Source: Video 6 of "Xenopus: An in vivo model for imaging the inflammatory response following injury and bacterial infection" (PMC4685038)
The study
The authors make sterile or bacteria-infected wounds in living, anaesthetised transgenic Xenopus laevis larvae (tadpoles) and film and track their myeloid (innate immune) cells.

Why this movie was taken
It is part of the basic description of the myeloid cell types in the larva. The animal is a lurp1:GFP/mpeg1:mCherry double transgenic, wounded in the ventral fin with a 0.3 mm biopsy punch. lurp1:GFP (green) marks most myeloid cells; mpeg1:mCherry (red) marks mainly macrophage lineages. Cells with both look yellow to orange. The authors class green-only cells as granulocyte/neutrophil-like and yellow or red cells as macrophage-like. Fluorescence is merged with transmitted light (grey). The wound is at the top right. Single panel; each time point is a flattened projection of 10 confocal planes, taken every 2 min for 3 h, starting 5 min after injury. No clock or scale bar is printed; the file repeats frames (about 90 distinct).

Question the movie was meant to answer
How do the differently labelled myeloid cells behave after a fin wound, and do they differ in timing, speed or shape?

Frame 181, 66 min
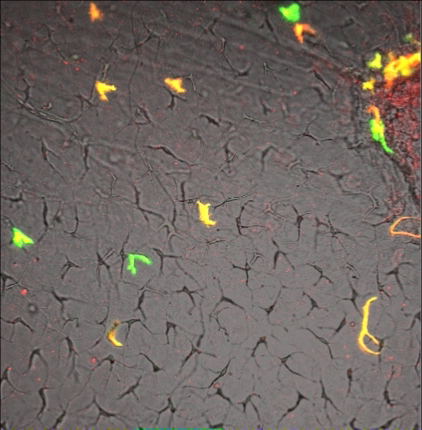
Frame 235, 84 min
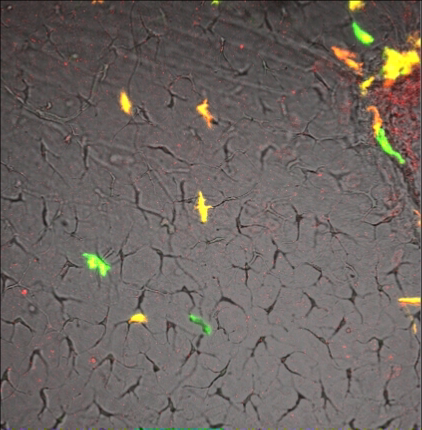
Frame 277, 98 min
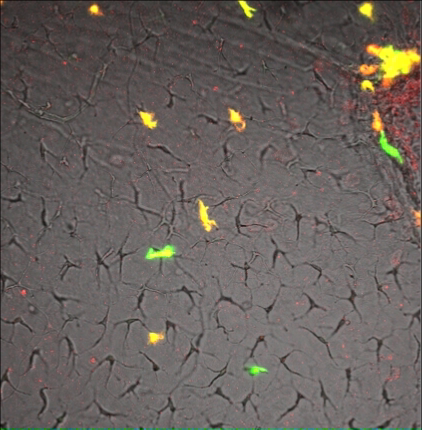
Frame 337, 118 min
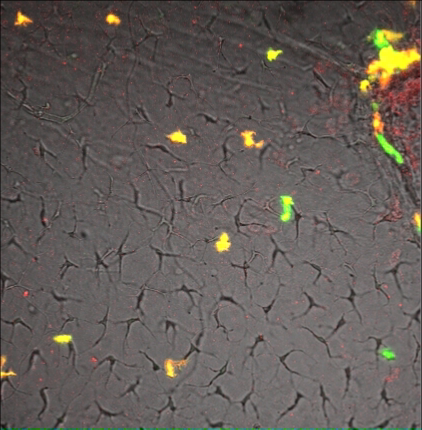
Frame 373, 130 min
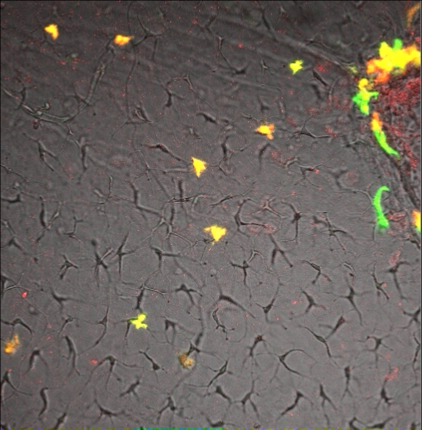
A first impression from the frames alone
A macrophage-like cell docks on a stationary neutrophil-like cell and the pair persists for about two hours. Seen: the lurp1-bright cell is at this spot from 5 min. A macrophage-like cell comes down to it at about 54-61 min, then stays end to end or overlapping with it to about 180 min, becoming narrow and almost immobile. Neither cell is visibly engulfed, and other neutrophil-like cells slide past without dislodging them. Known: in zebrafish, macrophage contact has been linked to neutrophils leaving wounds, and macrophages often clear neutrophils. Here contact is followed by neither. Inference: this could be stable adhesion, shared feeding on debris, failed engulfment, or macrophage retention by a neutrophil-held site. Flattened depth cannot prove membrane contact, and identity is less sure after about 168 min.

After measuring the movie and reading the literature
Macrophage parks beside a lingering wound-edge neutrophil
In one pair of cells in one tadpole movie, a macrophage-like cell reached a neutrophil-like cell already parked at a wound edge, overlapped it for about 20 minutes, then stayed end to end with it for over an hour, with no visible swallowing and no departure; why they stayed together is untested.

This concerns one pair of cells. A neutrophil-like cell is parked on the wound edge in all 24 time points before any macrophage reaches it, still extending and shortening its tail, so it is probably alive. A macrophage-like cell comes along the edge and meets it at about 59-61 min. For about 20 min it overlaps the neutrophil's upper end. The neutrophil's tip then lies 8-12 pixels further down the edge and the two settle end to end. They score as neighbours in 31 of 34 time points from 61 to 127 min, and in 58 of 62 to 183 min, the later part being contaminated by passing cells. The first reader's observation holds.

What keeps them together is untested. Depth planes, a death reporter, ablation and a census over larvae are all missing. My preferred reading, at about even odds, is that two cells already stopping at the edge became neighbours. The neutrophil stopped first. Two of three other edge macrophages also held their place, though one of these kept stepping almost as fast as an interior cell and the third went out of view. The partners' movements were not significantly correlated, but all correlations were positive and the test was weak. The overlap and tip displacement speak for a real interaction, and at least three other neutrophil-like cells moved on along the edge, so parking is not the rule.

No complete engulfment is seen. The neutrophil's area falls by about 12% while its mean green does not. The macrophage's green/red ratio is slightly higher afterwards, 0.52-0.63 against 0.48-0.50, and its green peak rises, but that spot appeared in its own body away from the overlap, and red is clipped. Nibbling is neither shown nor excluded. A dot beside the neutrophil's tail after about 163 min leaves late fragmentation open.

None of the two other double-reporter movies repeats it: movie 8 shows one brief contact, and movie 7 a long stay that ends in loss of the target. The paper marks 92 min for that stay. So long macrophage visits to neutrophils are already in this paper; only the absence of uptake, in one early pair, differs. Figs 1 and 2 and the text read do not describe the pair. Fig 1G matches the first frame but is labelled 1 hour, so absolute times are doubtful. Tethered live exchange in infection, pioneer neutrophils and contact-guided departure are the nearest outside reports. This is best filed as a minor variant of known behaviour.

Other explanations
1. Specific adhesion, or the neutrophil's site retaining the macrophage (about 20%). FOR: direct approach, arrest at the partner, tip displacement, passers do not dislodge it, weakly positive rho. AGAINST: no significant coupling; 2 of 3 other margin macrophages held their place without such a partner. n = 1.

2. Failed or partial engulfment, or nibbling (about 15%). FOR: early overlap; neutrophil area about 12% smaller; macrophage-mask green/red 0.48-0.50 at 57-61 min, 0.71-0.77 during overlap, 0.52-0.63 at 81-125 min, so slightly higher after than before; macrophage summed green 6,600-11,500 before, 15,400-18,400 after, while its mask grew from 104-164 to about 200-240 px; peak green in the macrophage rose from 66 at 53 min to about 150-170 at 61-63 and 173-206 at 85-125 min. AGAINST: the green spot at 61-63 min is in its own body, away from the overlap; red rose with green, as a thickening or refocusing cell would do; interior macrophages have ratios of 0.75-0.86; mean neutrophil green did not fall. Red is clipped in about a third of macrophage pixels, so transfer is neither shown nor excluded.

3. Overlap of cells at different depths (about 15%). FOR: 10 planes over 120-240 um, so planes over 12 um apart. AGAINST: facing ends change shape around each other for over an hour.

4. Successive cells at the spot: not seen to about 165 min; open after about 167 min.

5. Frame repeats or drift: excluded as the cause.

6. Shared feeding on debris: no debris label; untestable.

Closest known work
Nearest: PMC4685038 (opened; source), Fig 2A-C: a macrophage stays about 92 min on a lurp+ target. Same animal and reporters, similar duration. Differs: dying target, engulfed, 24 h after wounding. What is left as new is only the outcome: a long early pairing with no visible uptake and no departure, in one pair.

PMC6746390 (opened passages): live neutrophils hand fungal spores to macrophages through tethered contact in zebrafish. Differs: infection, cargo transfer.

PMC8298094 (opened passages): non-motile, non-apoptotic pioneer neutrophil at zebrafish wounds. Differs: it rounds up and seeds a swarm.

PMC7289964 (opened passages; review): macrophage contact guides neutrophils away from wounds (citing Tauzin 2014, PMC4259815, tried, not in the open collection); macrophages clear neutrophil debris. Neither outcome is seen here.

PMC7604347 (opened passages): no notable neutrophil-macrophage interactions on the injured zebrafish heart; mpeg1+ neutrophils exist, so colour is not proof of identity.

PMC12229712 (opened passages): live neutrophils ingested by macrophages after bacterial protease treatment.

PMC12376556 (opened passages): crosstalk through vesicles; no pair duration found in the passages read.

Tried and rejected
Green transfer: not shown. Ratio slightly higher after than before (0.48-0.50 to 0.52-0.63), but the core brightened in the macrophage's own body first and red is clipped.
Pair total green: about 62,000 units at 59 min, 66,000-72,000 at 65-95 min, 55,000-64,000 at 101-125 min; the rise and fall is unexplained (focus or display are possible) and does not support a simple gain or loss.
Coupling: no significant correlation, weak test.
Macrophage arrest as unusual: not supported; 2 of 3 other margin macrophages also held their place, one of them still stepping.
Drift and frame repeats: not the cause.
Automatic masks after about 129 min: merge with passing cells, not relied on.
Repeat in movies 7 and 8: 0 of 2.

